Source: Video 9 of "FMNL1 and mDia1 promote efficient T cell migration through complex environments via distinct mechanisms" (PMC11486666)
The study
The authors compare two actin-polymerising formins, FMNL1 and mDia1, in mouse T cells, using wild-type (WT) and knockout (KO) cells moving in lymph nodes, on flat surfaces and in 3D collagen gels, with and without cytoskeletal drugs.

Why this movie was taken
It is the drug-treated half of a pair; the other movie shows DMSO vehicle. Activated T cells of three genotypes were dye-labelled, mixed and embedded in low-density collagen (0.5 mg/mL) with the chemokine CXCL10 (100 ng/mL) and 2.5 µM nocodazole, which destabilises microtubules. Caption colours: WT red, FMNL1 KO green, mDia1 KO cyan. The paired control's caption lists WT cyan, FMNL1 KO red, mDia1 KO green, so the colour key is not fully certain. Colours mark whole cells by genotype, not a protein. Lines show each tracked cell's path over the prior 10 min. Single-panel time-lapse confocal, 51 frames, about 30 s apart, clock (min:s) 0:00 to 25:00. Scale bar 50 µm.

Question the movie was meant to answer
How do T cells of the three genotypes move through sparse collagen when microtubules are destabilised, and do they differ?

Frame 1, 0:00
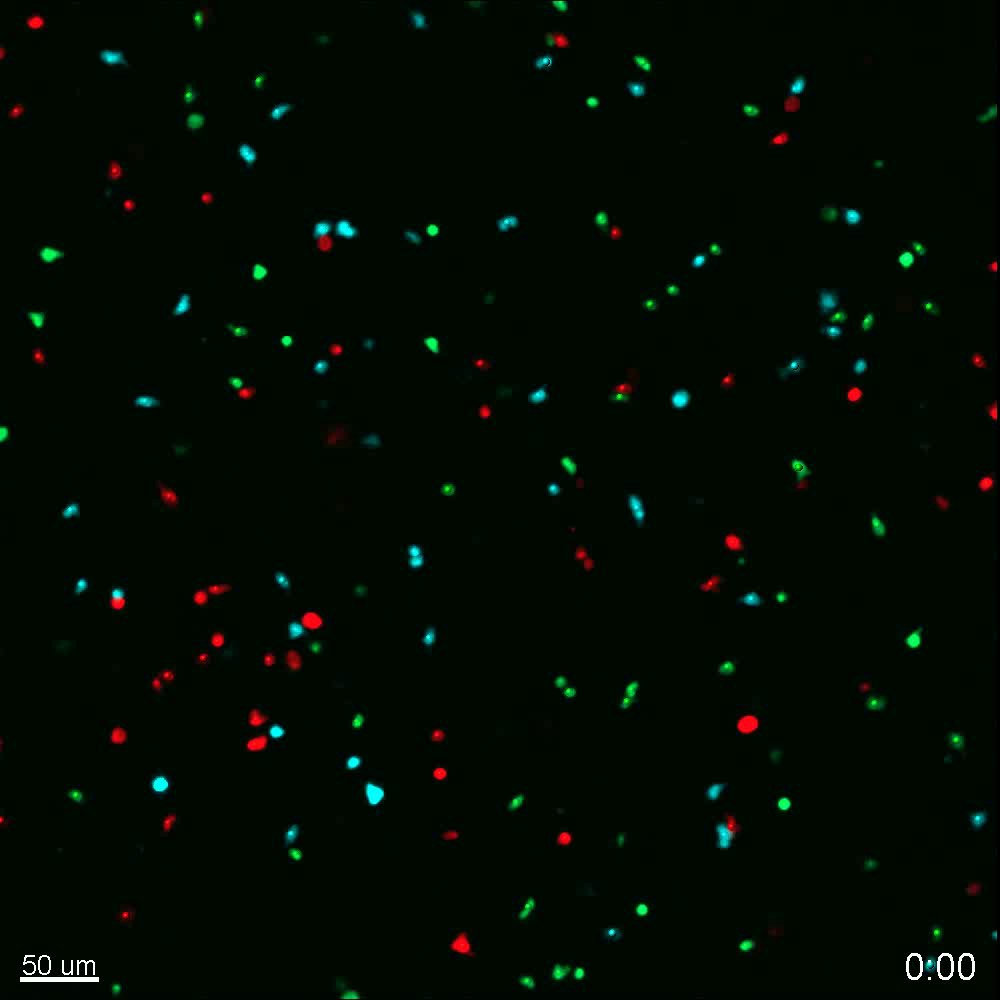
These are activated mouse T cells of three genotypes, WT, FMNL1 KO and mDia1 KO, sharing one sparse collagen gel. In such networks, T cells normally crawl in an amoeboid way: actin polymerisation pushes the front forward, myosin II contracts the rear, and the cell threads through pores with little need for strong adhesion. CXCL10, sensed through CXCR3, should promote polarity and motility. FMNL1 and mDia1 both build linear actin filaments, but mDia1 is also a RhoA effector linked to microtubule stability. In other cells, nocodazole frees GEF-H1 from microtubules, raising RhoA activity and contractility, so losing either formin might matter differently here. At this low density the pores are probably wide enough that squeezing the nucleus through is only a modest obstacle.

At the start, the genotypes are intermingled, so all face the same gel, chemokine and drug. Most cells are separate, with a few touching pairs and small groups. In each population some cells are compact and round, while others are elongated or tapered, so microtubule disruption has not abolished asymmetric shape, assuming the drug has acted. Shape alone does not show that a cell is crawling, and no paths exist yet, so speed and any genotype difference remain open. Genotype assignments also stay provisional because the colour key is uncertain.

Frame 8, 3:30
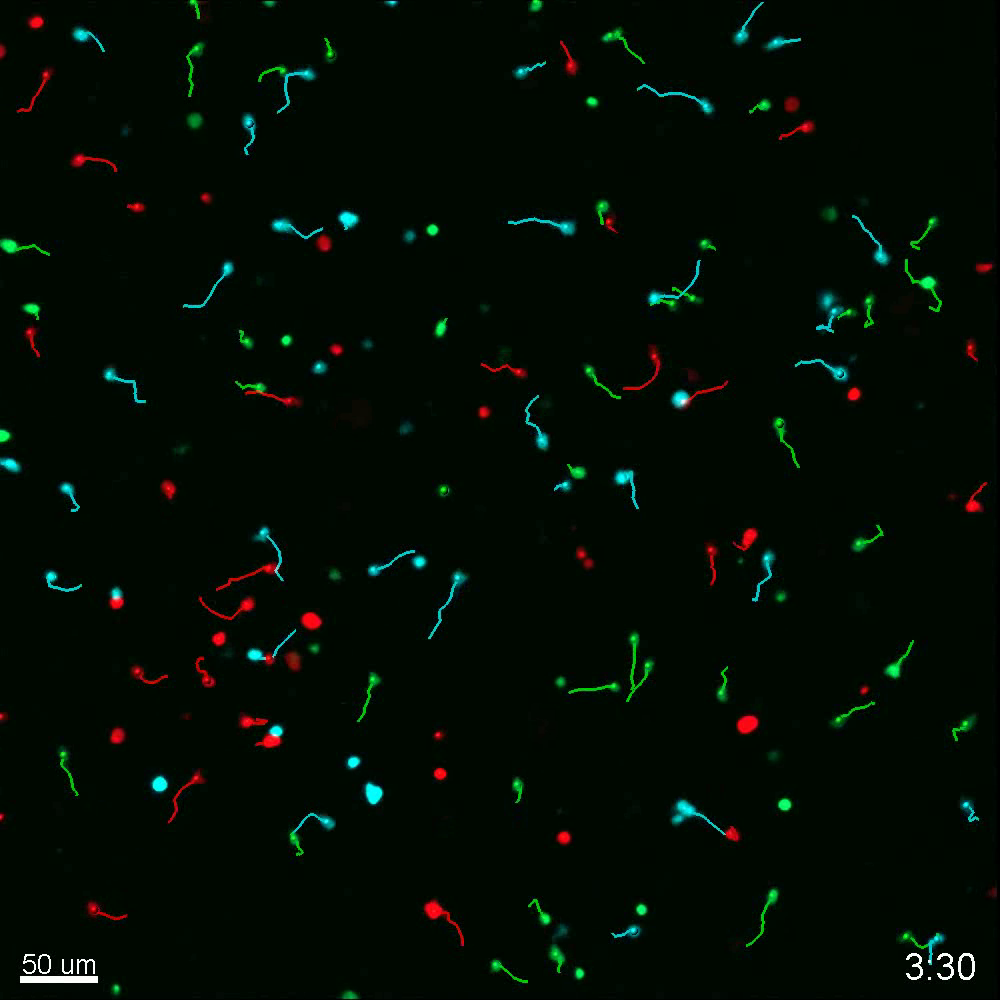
Many T cells of all three genotypes are now crawling, so with nocodazole present they can still polarise and move through sparse collagen. The fastest cover roughly 35-45 µm in 3.5 min, about 10-13 µm/min, well over a cell length each minute. Actin-driven protrusion and myosin II contraction probably supply this movement, with little need for intact microtubules, though microtubule loss is not imaged here.

Neighbouring cells head in different directions while compact, round cells in every population stay put, which rules out gel drift and fits CXCL10 acting as a uniform stimulus. Some paths run nearly straight, others bend sharply, perhaps where fibres redirect a cell or it forms a new front. The stationary cells may be unpolarised, over-contracted or dying.

The population captioned mDia1 KO (WT under the control's key) has several of the longest paths, while the one captioned WT (FMNL1 KO under that key) keeps many immobile cells. With paths still short, this is only a hint.

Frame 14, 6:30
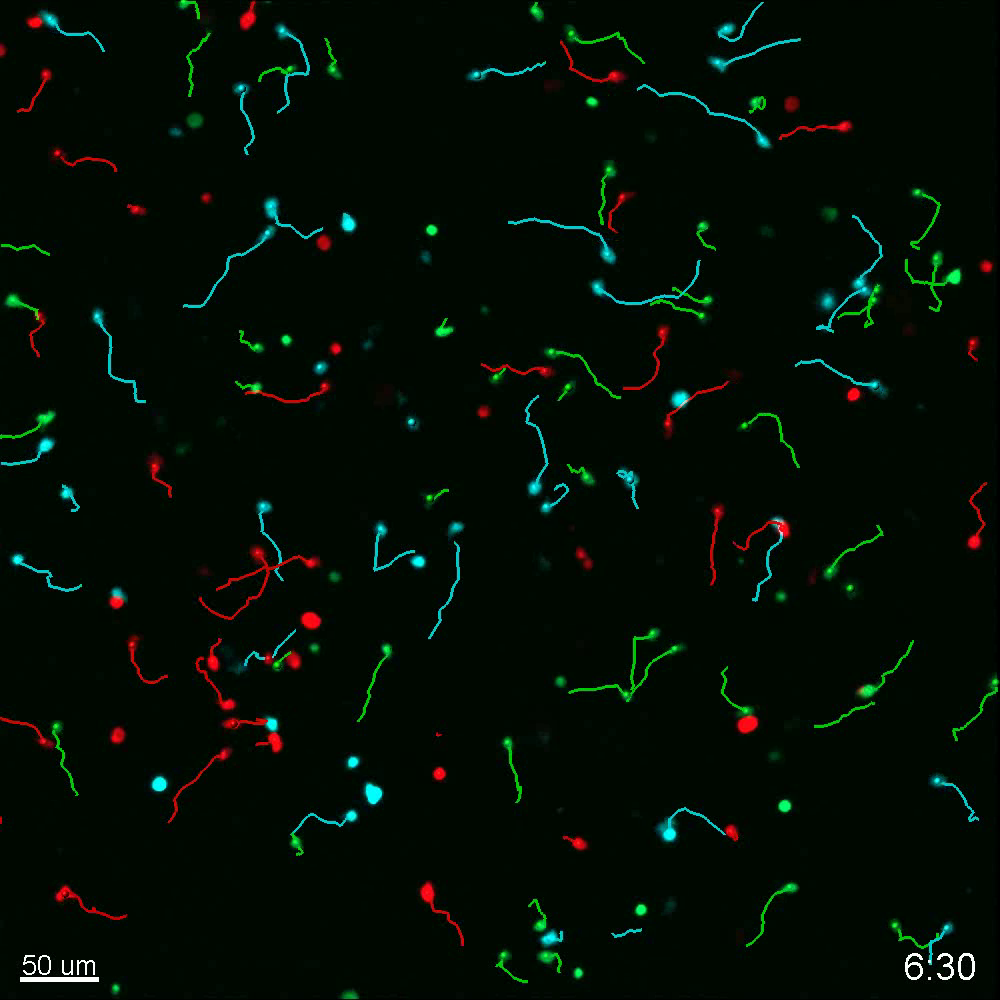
The motile T cells keep up their pace, so locomotion here is sustained, not a brief burst. The fastest cell, from the population captioned mDia1 KO (WT under the control's key), advances about 40 µm in 3 min. Such steady travel probably needs a stable actin front and contractile rear.

Persistence varies more than before. Some cells extend nearly straight paths, while others turn sharply or loop almost in place, as if the front repeatedly re-forms. In T cells crawling on ICAM-1, nocodazole leaves speed intact but destabilises polarity and causes frequent turning (PMC2808253). The loops here need not come from the drug, because cells in the paired vehicle movie loop and turn sharply too.

A cell captioned WT crawls past a motionless round neighbour and continues, so that contact did not arrest it. A few cells of that population that had barely moved now leave short paths, so stillness can be temporary. Many round cells remain fixed.

The population captioned mDia1 KO still has most of the longest paths, strengthening the hint, but the key remains unresolved.

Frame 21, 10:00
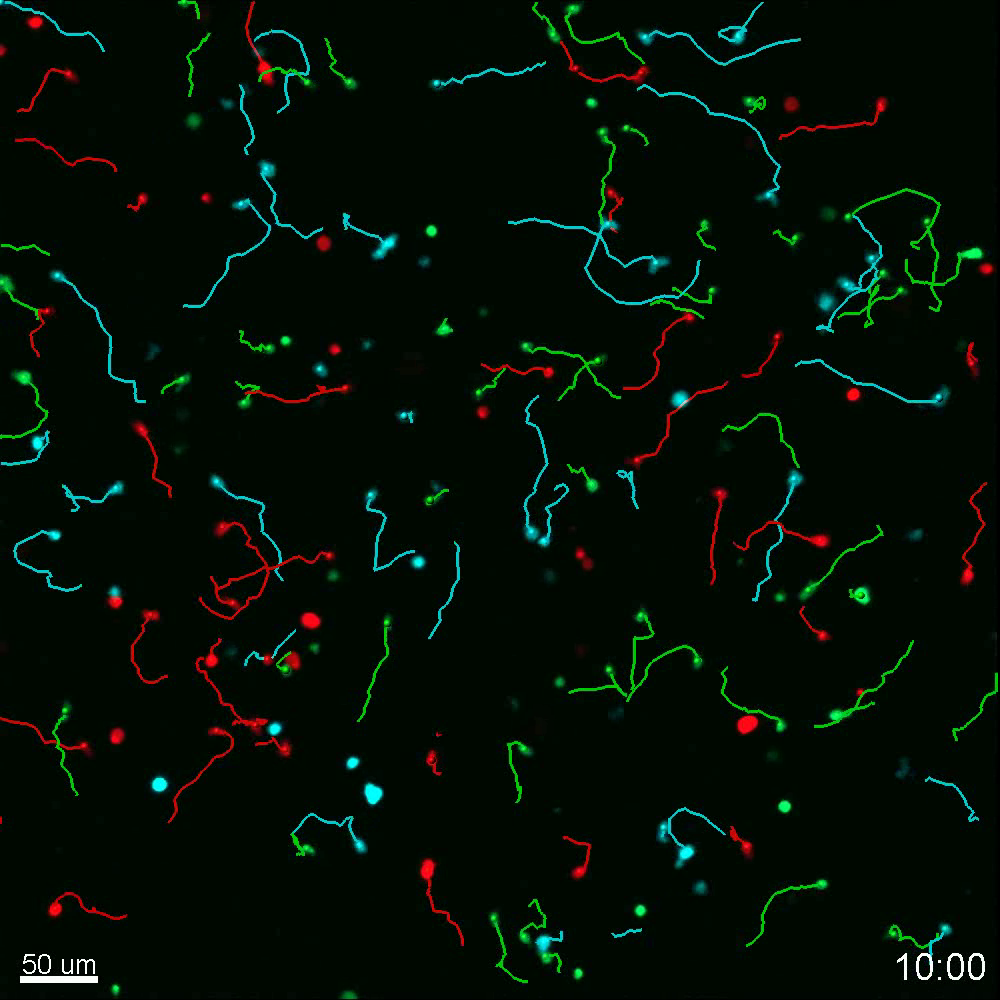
The T cells are still crawling hard at 10 min, so polarity and traction hold up with nocodazole in the gel. A cell of the population captioned mDia1 KO, which had only shuffled and changed shape within a few micrometres until about 7:30, then sets off, elongates and travels nearly 30 µm. It was alive and probing before it left; probably one of several competing actin fronts became dominant, with contractile myosin at the opposite end.

Other cells make wide U-turns while keeping speed, so direction can change without a stop. A cell captioned mDia1 KO and one captioned WT overlap at 6:30, then part on separate courses, so their encounter is brief.

The population captioned mDia1 KO leads in distance: among cells followed from the start, its median path is about 67 µm, against 34 µm for those captioned WT and 42 µm for FMNL1 KO. Top speed is less exclusive, since a cell captioned FMNL1 KO covers about 45 µm in 3.5 min. About half of each population is now moving, so the lead comes from how fast its moving cells travel (median about 7.6 against 5 µm/min), not from how many move.

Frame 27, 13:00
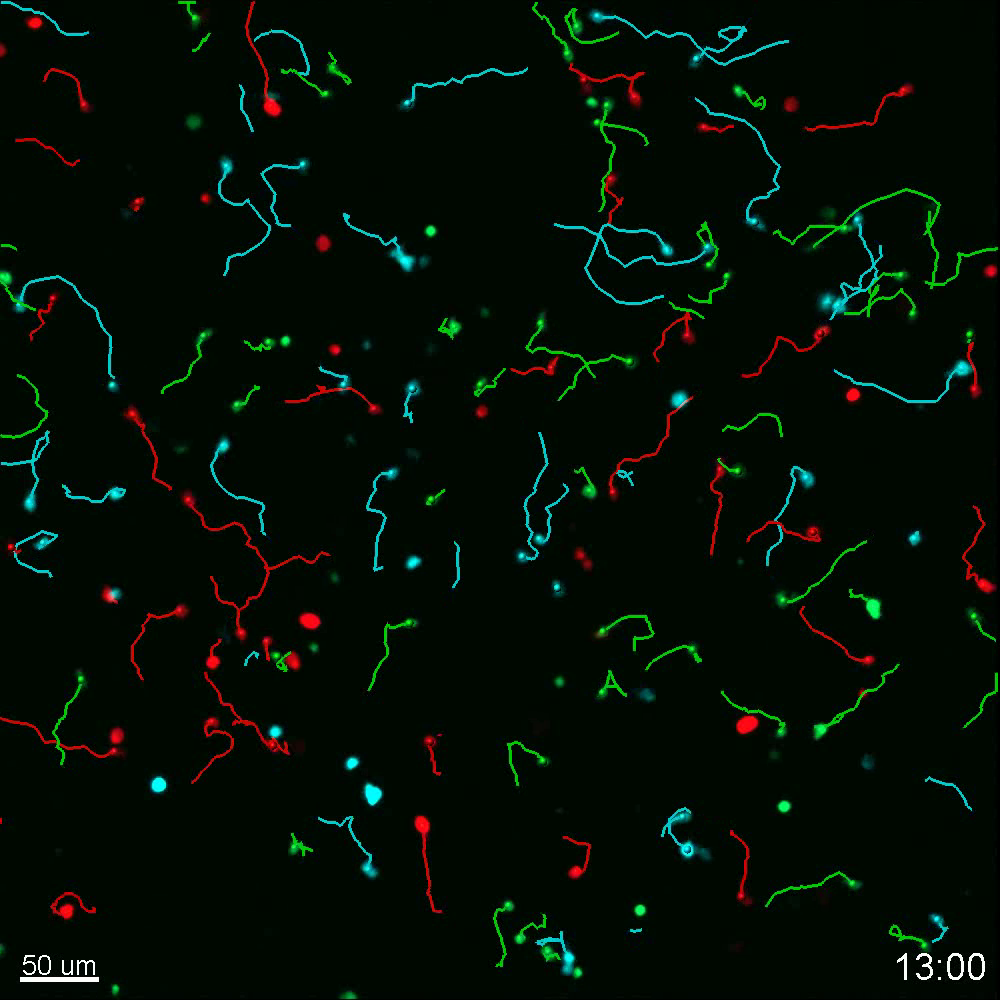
The T cells are switching between running and pausing, so crawling with nocodazole present is intermittent within single cells. A cell captioned WT that had run tens of micrometres now stalls and jiggles in place for 3 min, while one captioned FMNL1 KO, with only a short path before, travels about 30 µm. Stalling may reflect loss of a dominant actin front, but the stalled cell also dims, so it may instead be turning along the depth of the gel.

Tight loops are also escapable: a cell captioned mDia1 KO leaves its loop and moves almost 30 µm away. Another keeps roughly 13-14 µm/min around a broad arc, as fast as any cell so far, so turning costs it little.

A cell captioned FMNL1 KO appears mid-field around 11:00, and some paths fade without a cell at their end. Cells probably enter and leave the imaged depth, so paths understate travel.

The population captioned mDia1 KO still leads, but WT- and FMNL1 KO-captioned cells reach about 10 µm/min. Round, fixed cells persist in all three.

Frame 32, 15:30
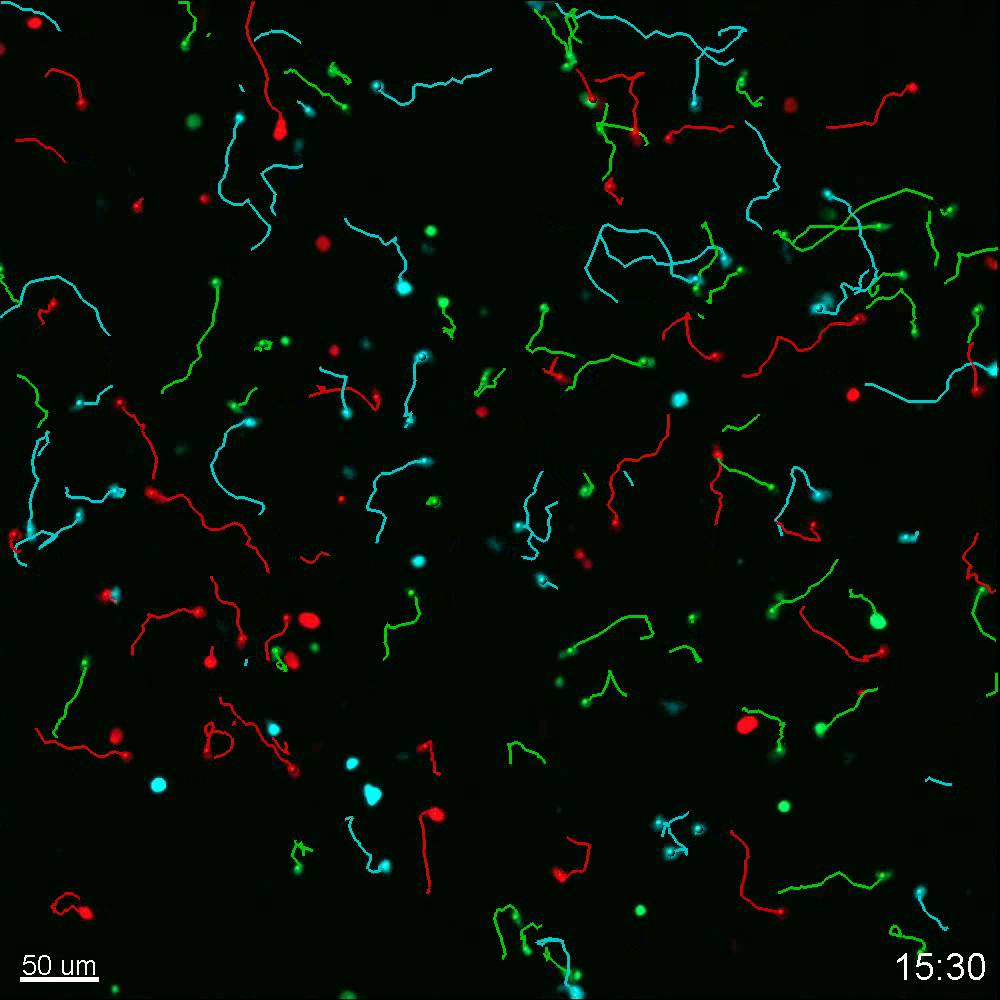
The T cells keep crawling at full pace past 15 min, and the best individuals overlap between genotypes. A cell captioned FMNL1 KO runs nearly straight for about 35 µm in 2.5 min (roughly 14 µm/min), matching the quickest mDia1 KO-captioned cell, while several captioned WT reach about 10 µm/min. Typical speed still differs: moving cells captioned mDia1 KO have a median near 7.6 µm/min, against about 5 for the other two, while 50-65% of each population moves. The populations therefore seem to differ in how fast a moving cell usually goes, more than in how many move.

One WT-captioned cell becomes pear-shaped as it travels, broad end leading and narrow rear trailing, as expected if actin drives the front and myosin contracts the rear. Another ends a long straight run with a sharp turn, and a looping FMNL1 KO-captioned cell moves off.

A WT-captioned cell crosses another's earlier path, then diverges slightly; they may share a gap or fibre, but chance is possible. Many round cells remain fixed, so spontaneous restarting is selective.

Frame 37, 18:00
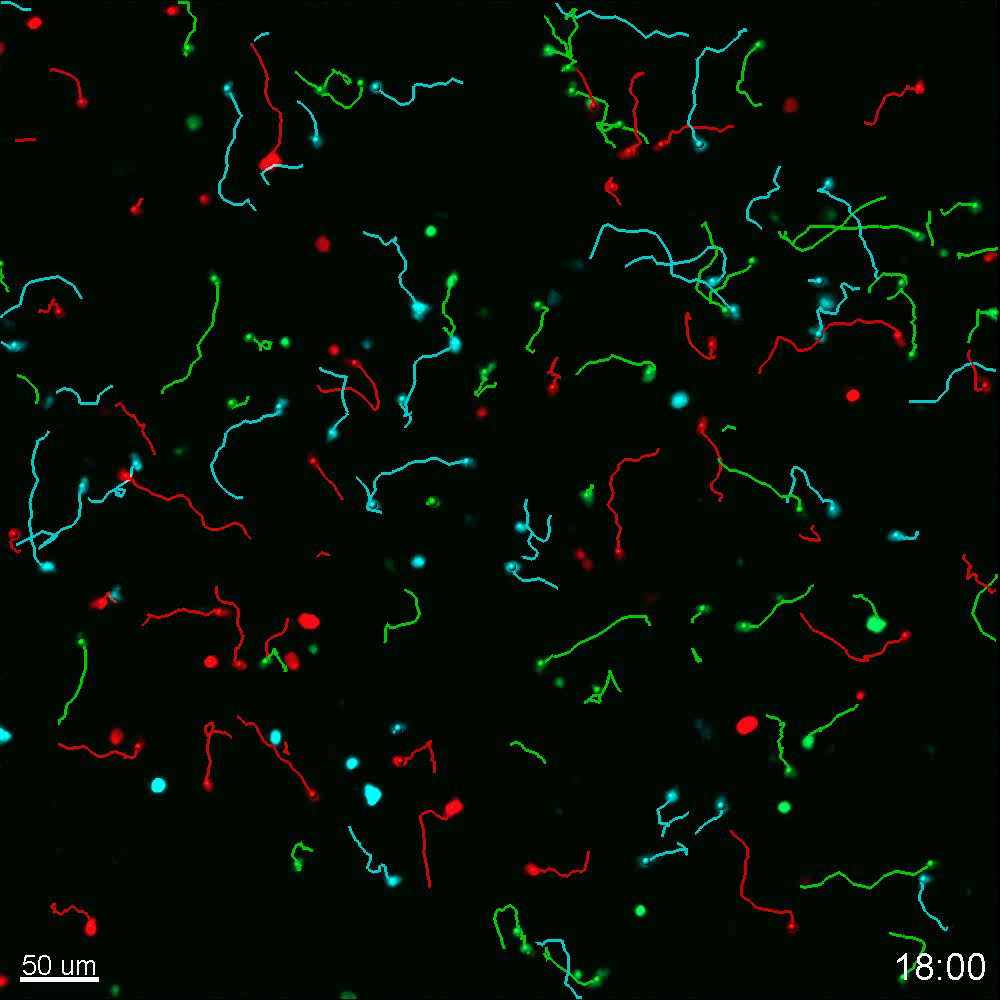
The T cells keep running, and the quickest WT-captioned cell now also reaches top speed. It comes up faintly from outside the imaged depth, is sharp by 15:30, and after 16:00 covers about 30 µm in 2 min (roughly 14 µm/min). It was therefore arriving from above or below, so its new path is no evidence of a cell polarising from rest. An FMNL1 KO-captioned cell runs at about 13 µm/min before its path ends.

Contacts do not bind these cells. A WT-captioned and an mDia1 KO-captioned cell approach head-on, touch by about 16:30 and slide past each other, still adjoining at 18:00 but with both moving on. Three clustered mDia1 KO-captioned cells spread apart in different directions, as expected if each sets its own front rather than following a shared gradient.

A WT-captioned cell leaves its tight loop along a straight path, whereas an FMNL1 KO-captioned cell circles. Round cells of every population remain fixed, and the share moving is similar (about 53-68%). Moving mDia1 KO-captioned cells are only modestly quicker in this interval.

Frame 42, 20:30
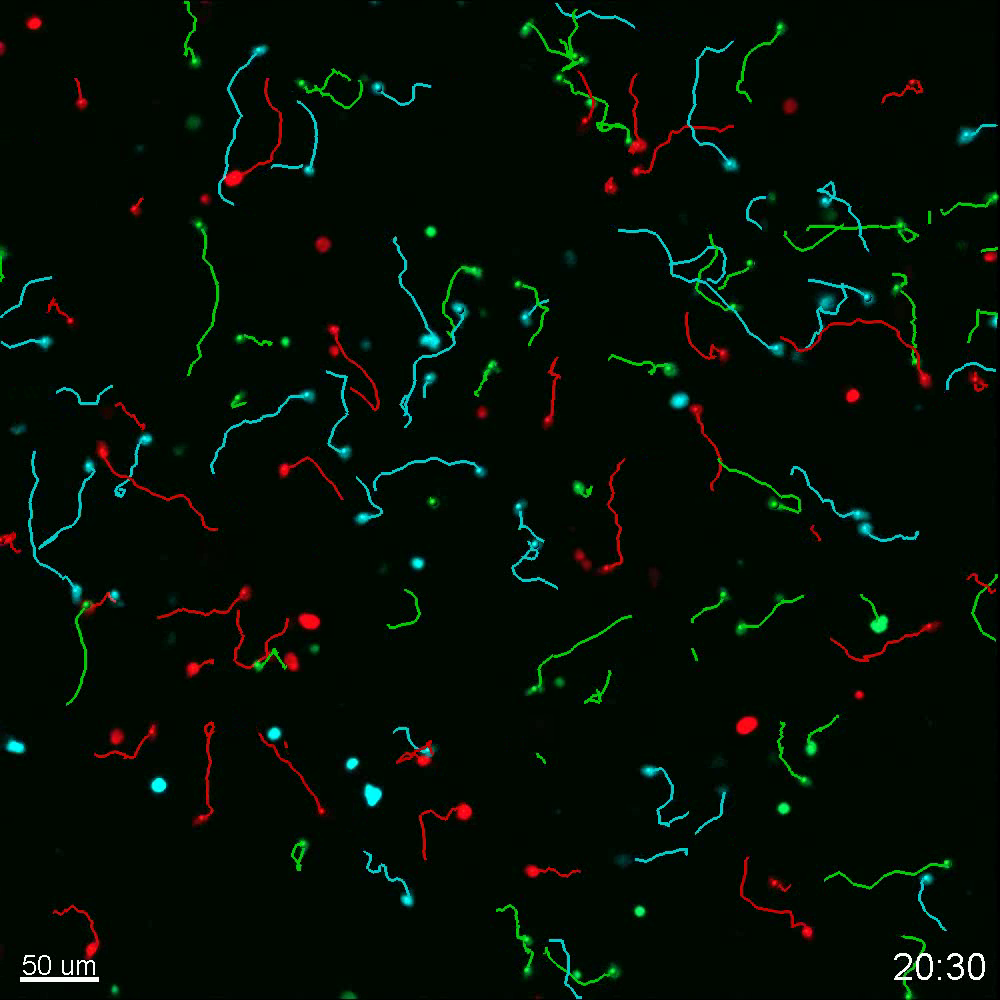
The T cells keep crawling fast past 20 min, with the drug present and no sign of slowing. The quickest cell, captioned mDia1 KO, covers about 36 µm in 2.5 min (roughly 15 µm/min), and a WT-captioned one reaches about 12, so the best individuals remain close.

Contact leaves little mark on their motion. The WT- and mDia1 KO-captioned pair that met head-on have fully separated, by nearly 30 µm. Two mDia1 KO-captioned cells travelling in opposite directions go by each other, while two others converge from opposite sides and nearly touch, with no outcome yet.

Some FMNL1 KO-captioned cells double back after long runs, and a WT-captioned one bends sharply; probably a new actin front overtakes the old one. A round WT-captioned cell with no path at 18:00 moves about 12 µm, and another that had barely advanced runs about 20 µm. Many round cells of all three populations still stay put, yet roughly 60% of each moves. What separates them is pace: moving mDia1 KO-captioned cells have a median near 7.6 µm/min, the others about 5.

